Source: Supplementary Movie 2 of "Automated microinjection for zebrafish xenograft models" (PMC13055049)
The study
The authors build a robot that finds anaesthetised zebrafish larvae lying on an agarose plate and injects dyes or cancer cells into them, and test it in several laboratories. A camera looks down through a 10× telecentric lens with a liquid lens that can shift the focus. The larvae are mainly 2 days post-fertilization.

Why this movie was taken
It is part of the description of the robot's optics. The robot has two light sources, a dome light giving broad rays (high numerical aperture, NA) and a coaxial light giving parallel rays (low NA). By its caption number and file order, this movie is the high-NA one; a companion movie shows low NA. It is a single transmitted-light colour view with no fluorescent marker described. The strain (wild-type ABTL or transparent Casper lines were used), exact age, frame interval and scale are not stated for this movie. The green cross and short blue line are screen overlays that the paper does not explain.

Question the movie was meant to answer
Which features of the larva, and at what depth, can be seen from above under this illumination?

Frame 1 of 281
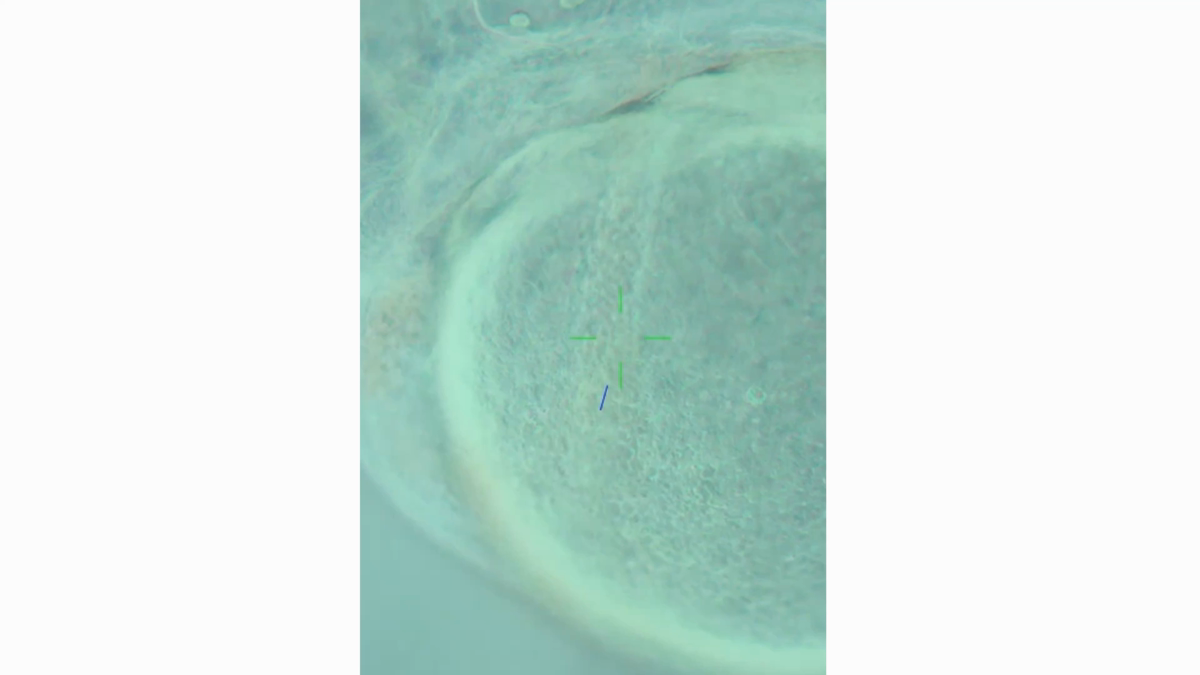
This is the front of an anaesthetised zebrafish larva, probably about 2 days old, lying on its side. It still lives off its yolk: a thin yolk syncytial layer surrounds the store, breaks down its lipid and protein, and exports lipoproteins to the blood. At this age, blood returning from the body normally crosses the yolk surface in the broad common cardinal vein (duct of Cuvier), just under the skin, to reach the heart in front of the yolk. That shallow course makes it a common injection route for cancer cells. The movie asks which of these layers can be seen from above, and at what depth, without a label.

Here the yolk fills much of the view as a rounded mass with a smooth, bright margin where it refracts light. The fine grain over it probably combines skin, yolk surface and blood cells; a faint band running down from its dorsal edge may be the vein. The warm tint in front of the yolk and along its lower front margin suggests haemoglobin in the heart region and inflow tract. Dorsally, a rounded vesicle containing a bright oval body is probably the ear with an otolith. One frame cannot show whether the heart is beating or blood is flowing.

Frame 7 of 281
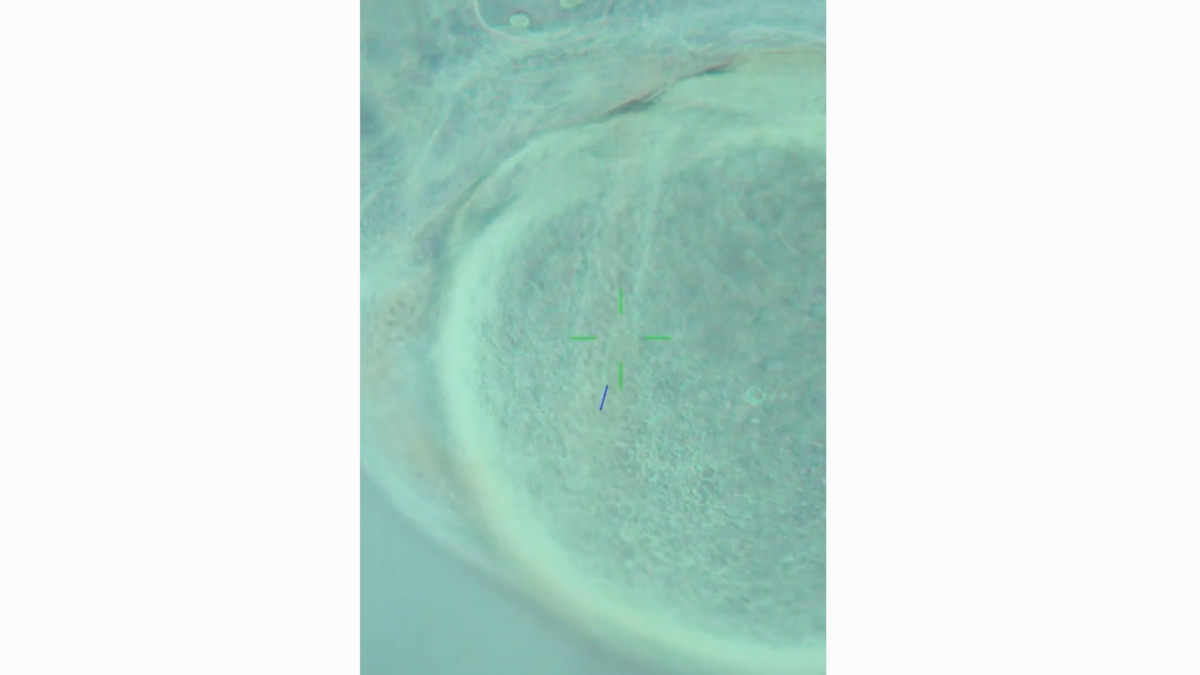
The heart is working: haemoglobin-rich blood shifts through the chambers in front of the yolk. At first the blood tint formed a diffuse patch in the upper heart region and a band along the yolk's lower front margin. That band has now faded, and a tinted patch has appeared just ahead of it within the pericardial region, while the upper patch has become more compact and speckled, probably with individual red cells. This fits blood passing from the inflow tract into a filling atrium as the ventricle changes phase, though the chambers' walls are too faint to assign with confidence.

The band across the yolk now looks more like the common cardinal vein: its pale edges stay put while the whole pattern of grains between them has shifted ventrally by about a third of the vessel's width. Red cells therefore run from the dorsal side of the yolk down toward its front and the heart, as venous return should. The otolith holds still, so body movement is not the cause.

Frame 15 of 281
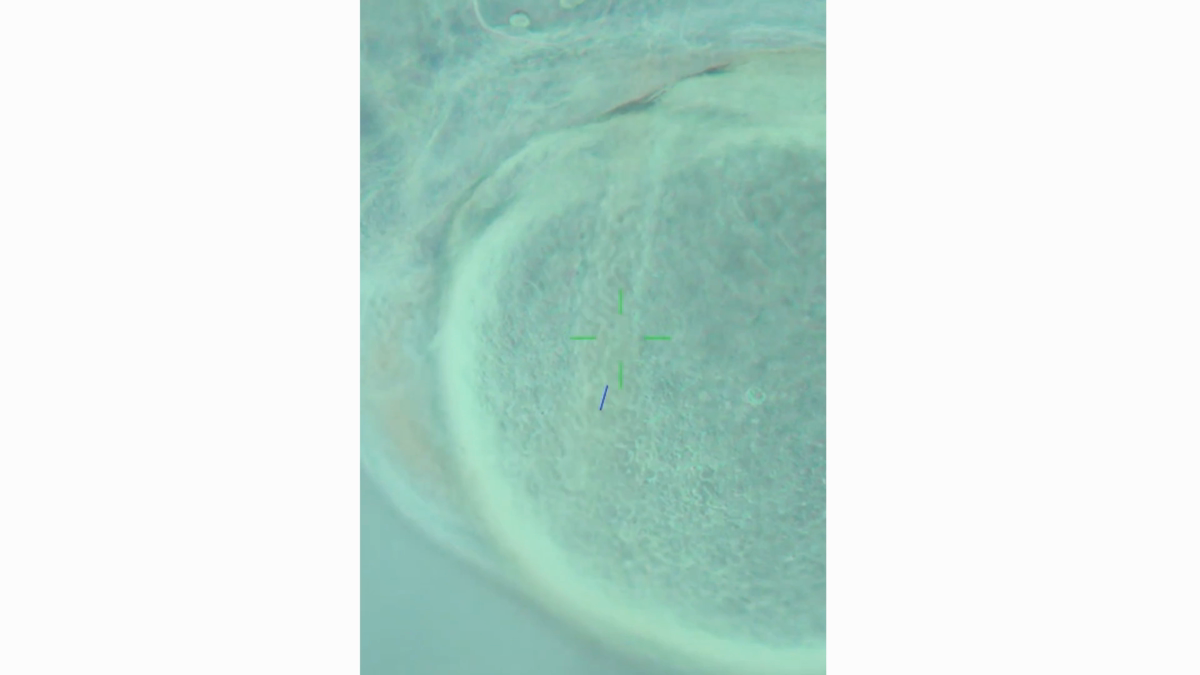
The heart goes on cycling, and its two blood-filled regions now change in opposite directions. The upper patch, compact and speckled before, first becomes diffuse and then fades and sits lower, while the patch beside the yolk's lower front margin grows broader and deeper in tint. This fits one chamber emptying as the other fills: either the ventricle ejects while the atrium refills from the vein, or blood passes directly between them. Without clear walls or a valve, the frames cannot separate these, so the label of the lower patch as atrium remains a guess.

Over the yolk, the red cells keep running ventrally between the vein's nearly fixed edges, and they speed up by roughly a sixth as the lower patch fills. Venous return therefore seems to pulse without stopping. At the same time the fine surface texture over the lower front of the yolk slides slightly toward the inflow region, while the dorsal yolk and otolith barely move. The filling heart probably tugs on the yolk surface and skin beside its inlet; a twitch of the whole larva would have moved everything.

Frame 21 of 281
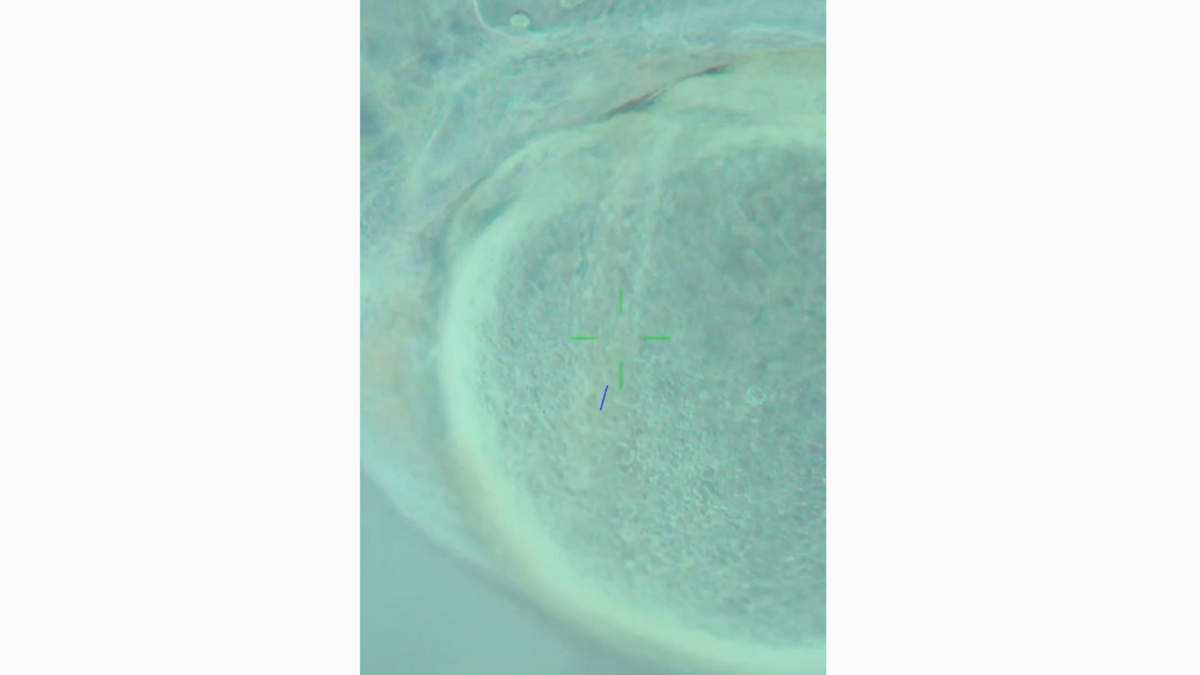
The lower chamber is now emptying into the upper one. The blood patch beside the yolk's lower front margin first stays broad, then gathers upward, so that tint crosses the gap between the two regions just as the lower part clears and the upper heart region regains a speckled tint. Blood tint also starts to return as a thin band along the yolk margin. The distribution is on its way back to that at the start of the movie but has not reached it: some blood still lies between the chambers, and the upper patch is only about half restored.

This order strengthens the reading of the lower patch as atrium, probably contracting and driving blood into an upper chamber, the ventricle. The returning band probably marks the inflow tract holding or refilling with blood, although some backflow from the contracting atrium is possible, since valves are still immature at this age.

In the vein, red cells keep moving ventrally and run at about the fastest seen so far while the atrium is full, so its contraction begins at the end of a strong venous inflow. The yolk surface beside the inlet begins to slide back as the lower chamber clears.

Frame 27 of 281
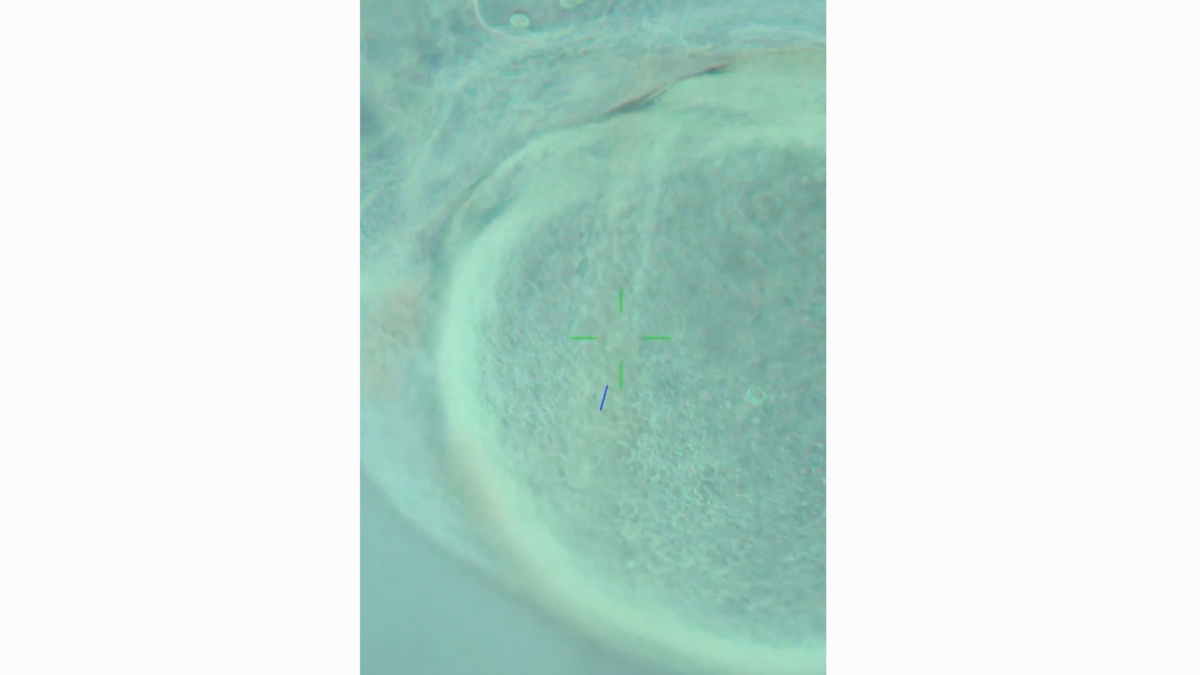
The heart completes its first full beat, and the upper chamber, probably the ventricle, finishes filling. Its blood tint starts diffuse, with more blood still lying between the chambers, then gathers by the end of the interval into a deeper, speckled patch with a fainter tail below it. The deepening could mean more red cells in the light path, or cells slowing enough to be resolved as the chamber reaches the end of filling.

Blood tint persists and deepens along the yolk's lower front margin, while the last tint just ahead of it clears. The presumed atrium therefore now looks largely empty, with blood waiting in or moving through the inflow tract. Upper patch filled, lower patch clear and inflow band present is the state in which the movie began, about 26 frames ago; the compact upper patch seen with a visible lower patch shortly after that was a slightly later phase.

In the vein, red cells still move ventrally but are slowing again, as expected if an atrium that has just contracted is not yet drawing blood in.

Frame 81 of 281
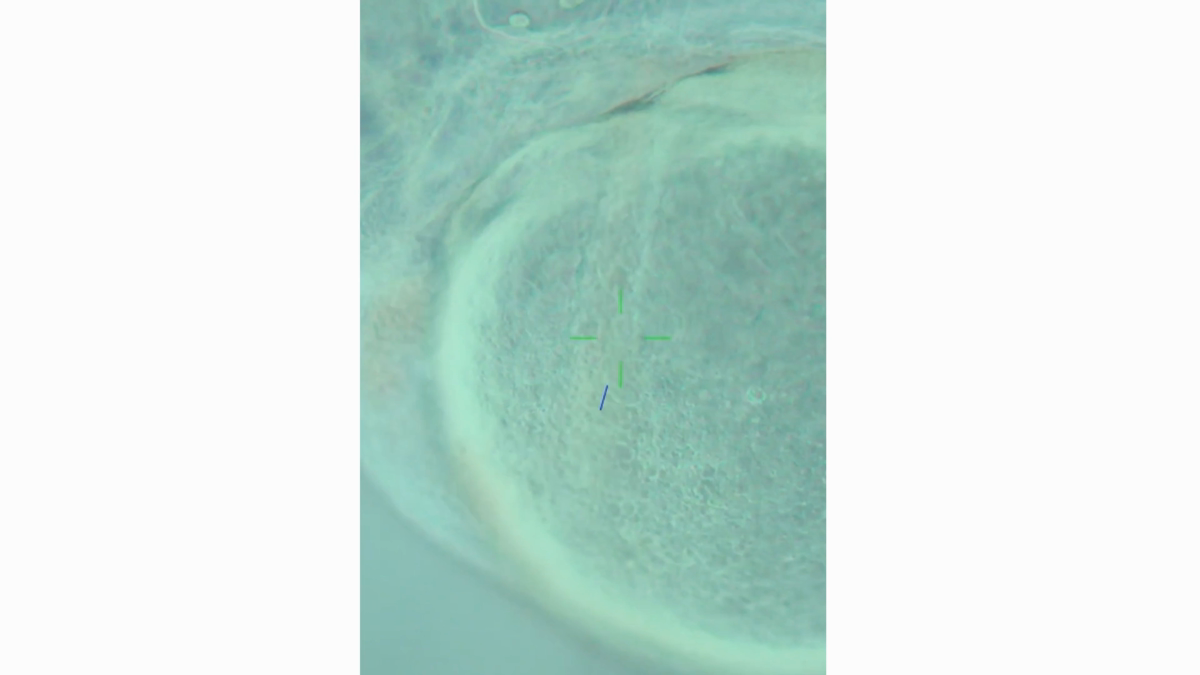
The heart keeps a regular beat, and its state has not visibly changed: blood again fills the upper chamber and a thin band along the yolk's lower front margin, much as it did at frame 27. In the latest beat, the upper chamber empties while blood leaves that band and collects in the lower chamber. The lower patch broadens, holds and shifts upward, then clears rapidly as the upper chamber refills and the band returns. This order strengthens the reading of inflow tract to atrium to ventricle, with atrial filling over about a third of the beat and a briefer atrial contraction, though walls and valves remain unseen. The beat takes about 27 frames.

Over the yolk, red cells keep travelling ventrally between the vein's steady edges, fastest while the presumed atrium is full and slowest just after it has emptied. The flow swells and eases with each beat but never reverses there.

The stationary otolith suggests anaesthesia is suppressing body movement without stopping the heart. Only the yolk surface nearest the inflow tract shifts, sliding slightly toward it and back once per beat.

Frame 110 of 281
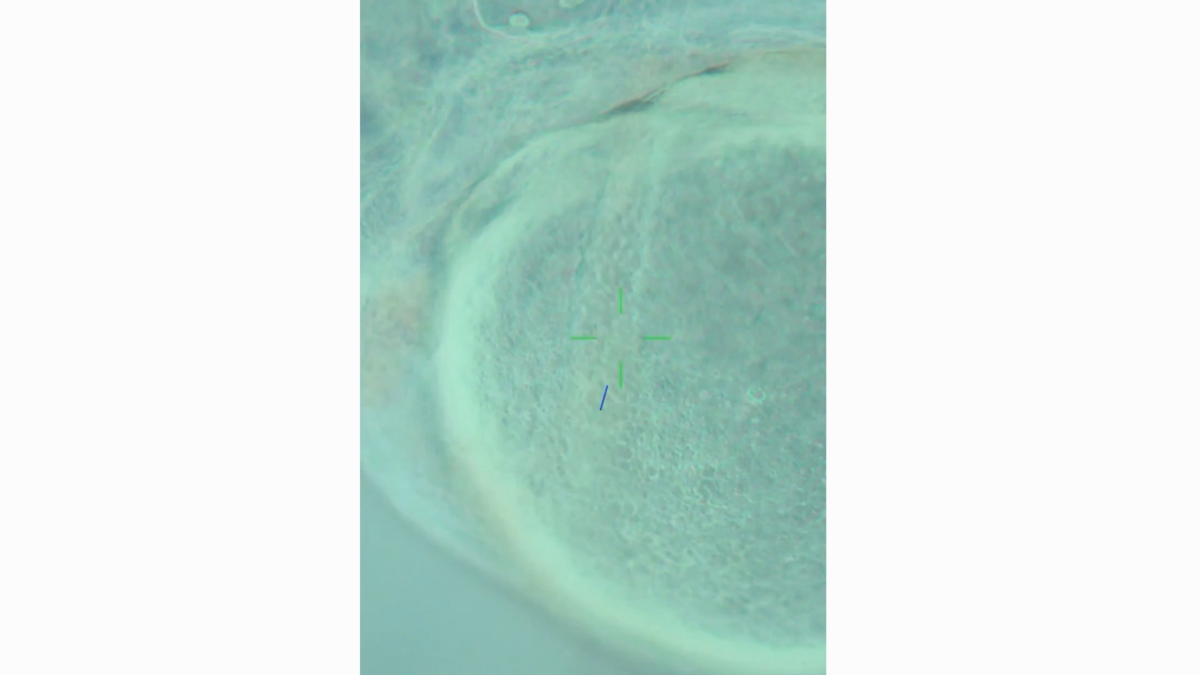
The heart's pumping pattern has not visibly changed: blood again lies in the upper chamber, with a thin band back along the yolk's lower front margin. In between, the band and upper patch faded as the lower patch filled, remained broad for much of the interval, then cleared as the upper chamber refilled. This repeats the proposed inflow tract, atrium, ventricle order at a similar period, with no sign of arrest or blood pooling.

A small pale point stands on the yolk margin between the chambers. It becomes distinct as the lower chamber starts to fill, climbs dorsally along the margin while that chamber fills and the upper one empties, then drops back as the lower one clears, and is fainter now. This resembles the junction between atrium and ventricle being drawn toward a contracting ventricle and released, so it is probably heart or pericardial wall pressed against the yolk, though its identity is unproven.

Over the yolk, oval grains, probably red cells, are distinct in the dorsal part of the vein and keep flowing ventrally. The vein and nearby surface texture are sharper than the blood in the heart, which suggests that focus lies near the yolk surface, although faster motion could also blur the heart's blood cells.

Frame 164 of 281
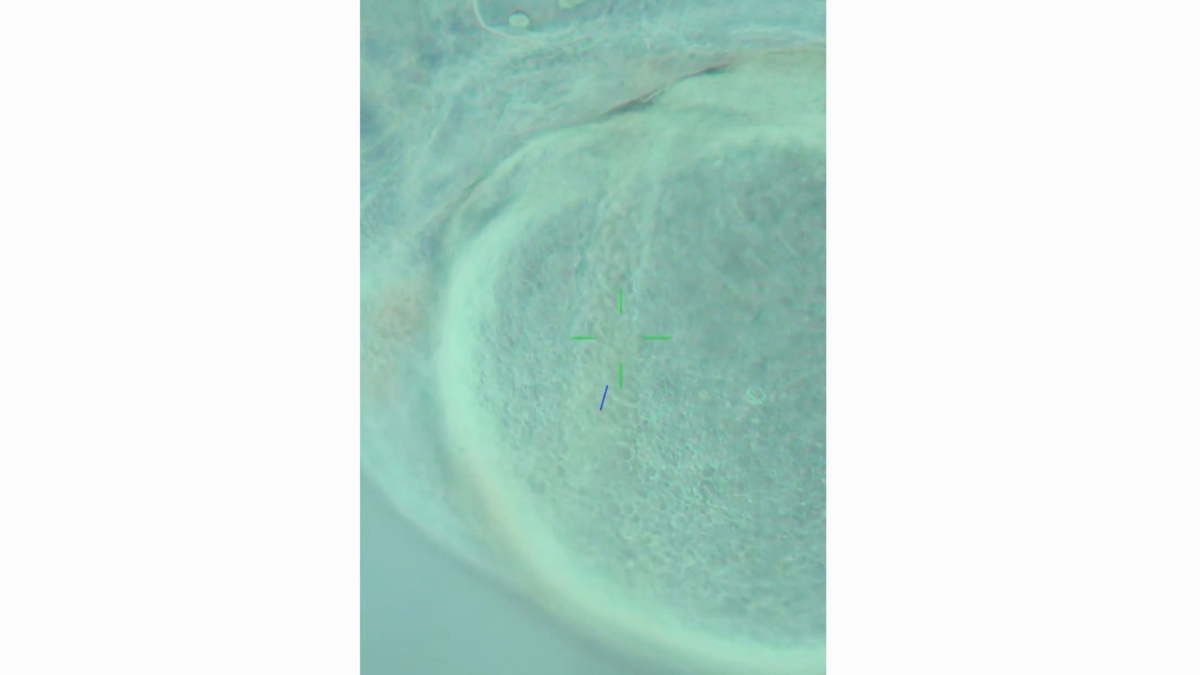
The heart keeps its rhythm over about two more beats, with no visible change in state: blood again fills the compact upper chamber and a thin band along the yolk's lower front margin. The two chambers do not mirror each other in speed. In the latest beat, the lower chamber fills within about a third of the beat and stays broad for much of the rest, while the upper chamber loses its tint gradually over about half the beat. The lower chamber then clears abruptly, and the upper one refills within a few frames. This fits a quick atrial squeeze followed by a longer ventricular ejection. The alternation probably helps filling, because an emptying ventricle leaves room for the atrium within the pericardium.

The pale point on the yolk margin again rises as the lower chamber fills and has merged back into the margin now. That beat-linked travel favours moving heart or pericardial wall, perhaps near the junction between the chambers, over debris.

Red cells remain resolvable in the dorsal part of the vein, while the heart shows mainly as haemoglobin tint. Under this light, absorption by blood reveals the chambers even where their transparent walls give too little contrast to trace.

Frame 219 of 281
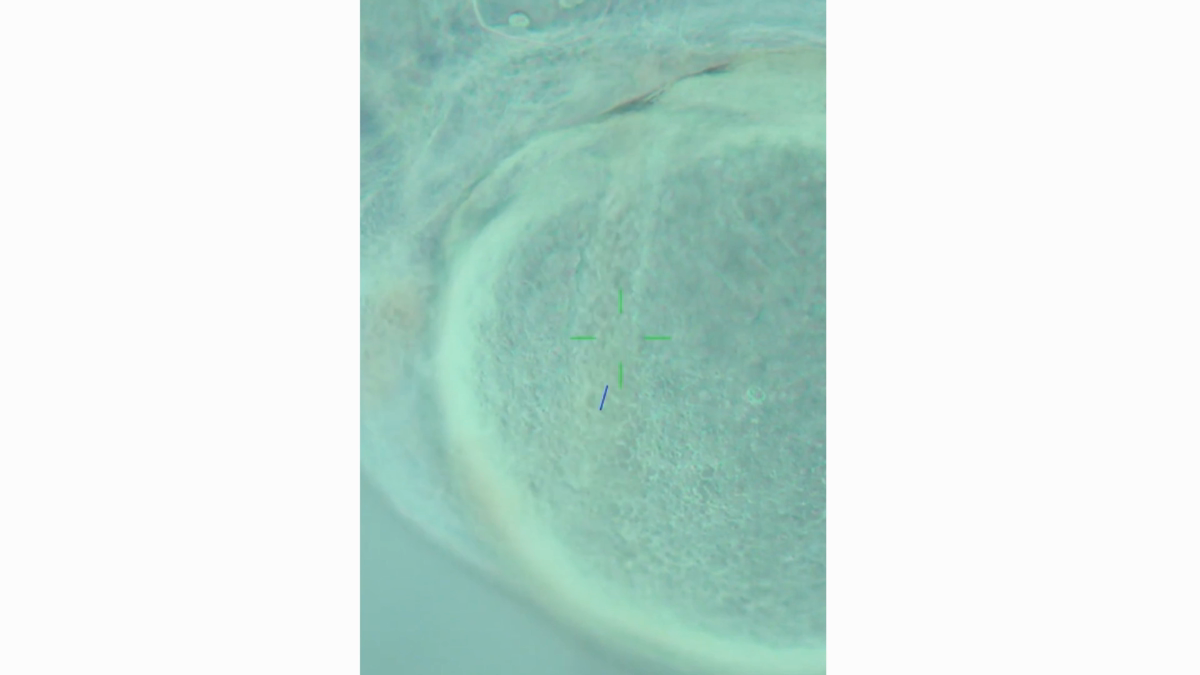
The heart is still beating steadily, with no visible change in state over about two more beats: blood again fills the compact upper chamber, with a band along the yolk's lower front margin. The beat remains close to 27 frames, with no sign of slowing or blood pooling, so the larva seems to be tolerating the anaesthetic and handling.

The inflow band adds one detail. It returns as the lower chamber abruptly clears, keeps deepening for several frames while that chamber is empty, and drains as it refills. Venous blood may be held up at the entrance of the contracting atrium, or some may be pushed back, since valves are still forming at this age; reversing flow is documented in zebrafish hearts on the second and third days, most strongly at the junction between atrium and ventricle (PMC2773122). Farther upstream, over the yolk, red cells slow at this phase but keep moving toward the heart, so any reflux does not reach that stretch of vein.

In the vein, red-cell grains stay distinct dorsally, while farther down the yolk they merge into a faint tint, perhaps because the vessel broadens or curves out of focus there.

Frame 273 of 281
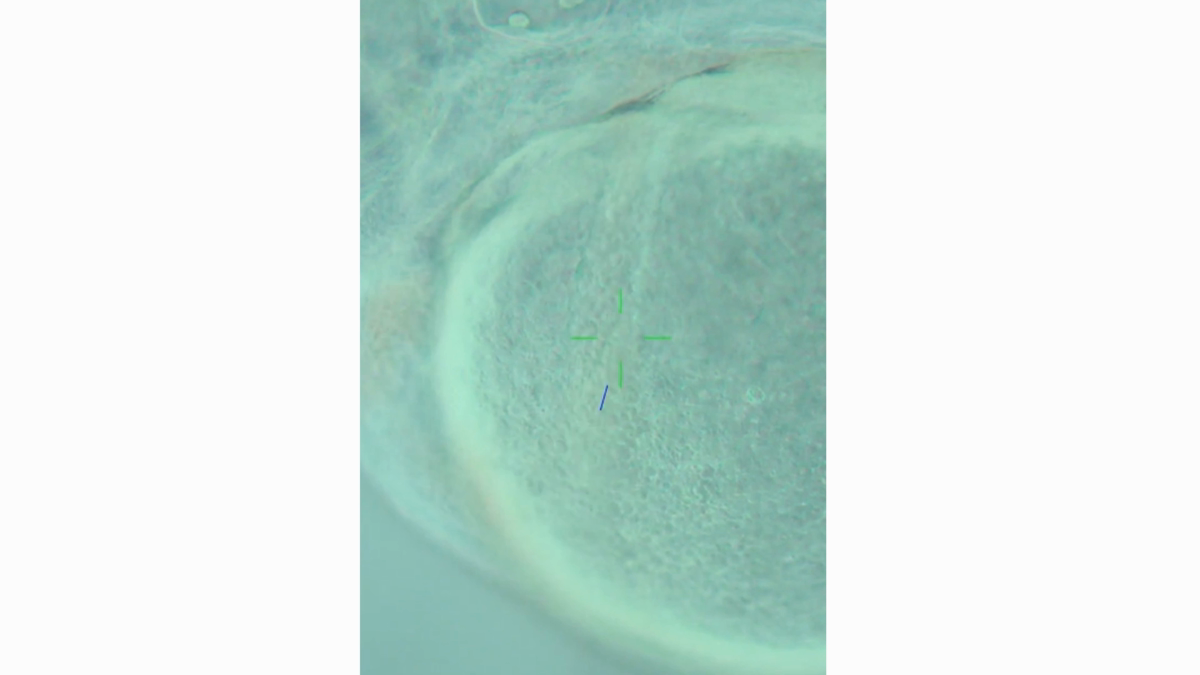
The heart keeps the same rhythm over about two more beats, with no visible change in state: blood again fills the compact upper chamber and a thin band along the yolk's lower front margin. In the latest beat, the presumed atrium takes in blood from that band while the upper patch fades, stays full for about a third of the beat, then clears within roughly four frames as the upper chamber refills. Slower filling and fast emptying fit venous inflow followed by active atrial contraction.

Between the vein's nearly fixed edges, red cells still move ventrally and speed up and slow down with the beat, so venous return continues.

A dark, elongated body at the yolk's dorsal edge has not changed with the beat. It may be a melanophore, which would argue against a Casper larva, but a fold or dense tissue could look similar. It also has a warm tint and lies at the dorsal end of the vein, where the cardinal veins normally join, so a steady column of venous blood is possible too. Overall, this view resolves shallow vein edges and cells, while the heart shows mainly through its blood.

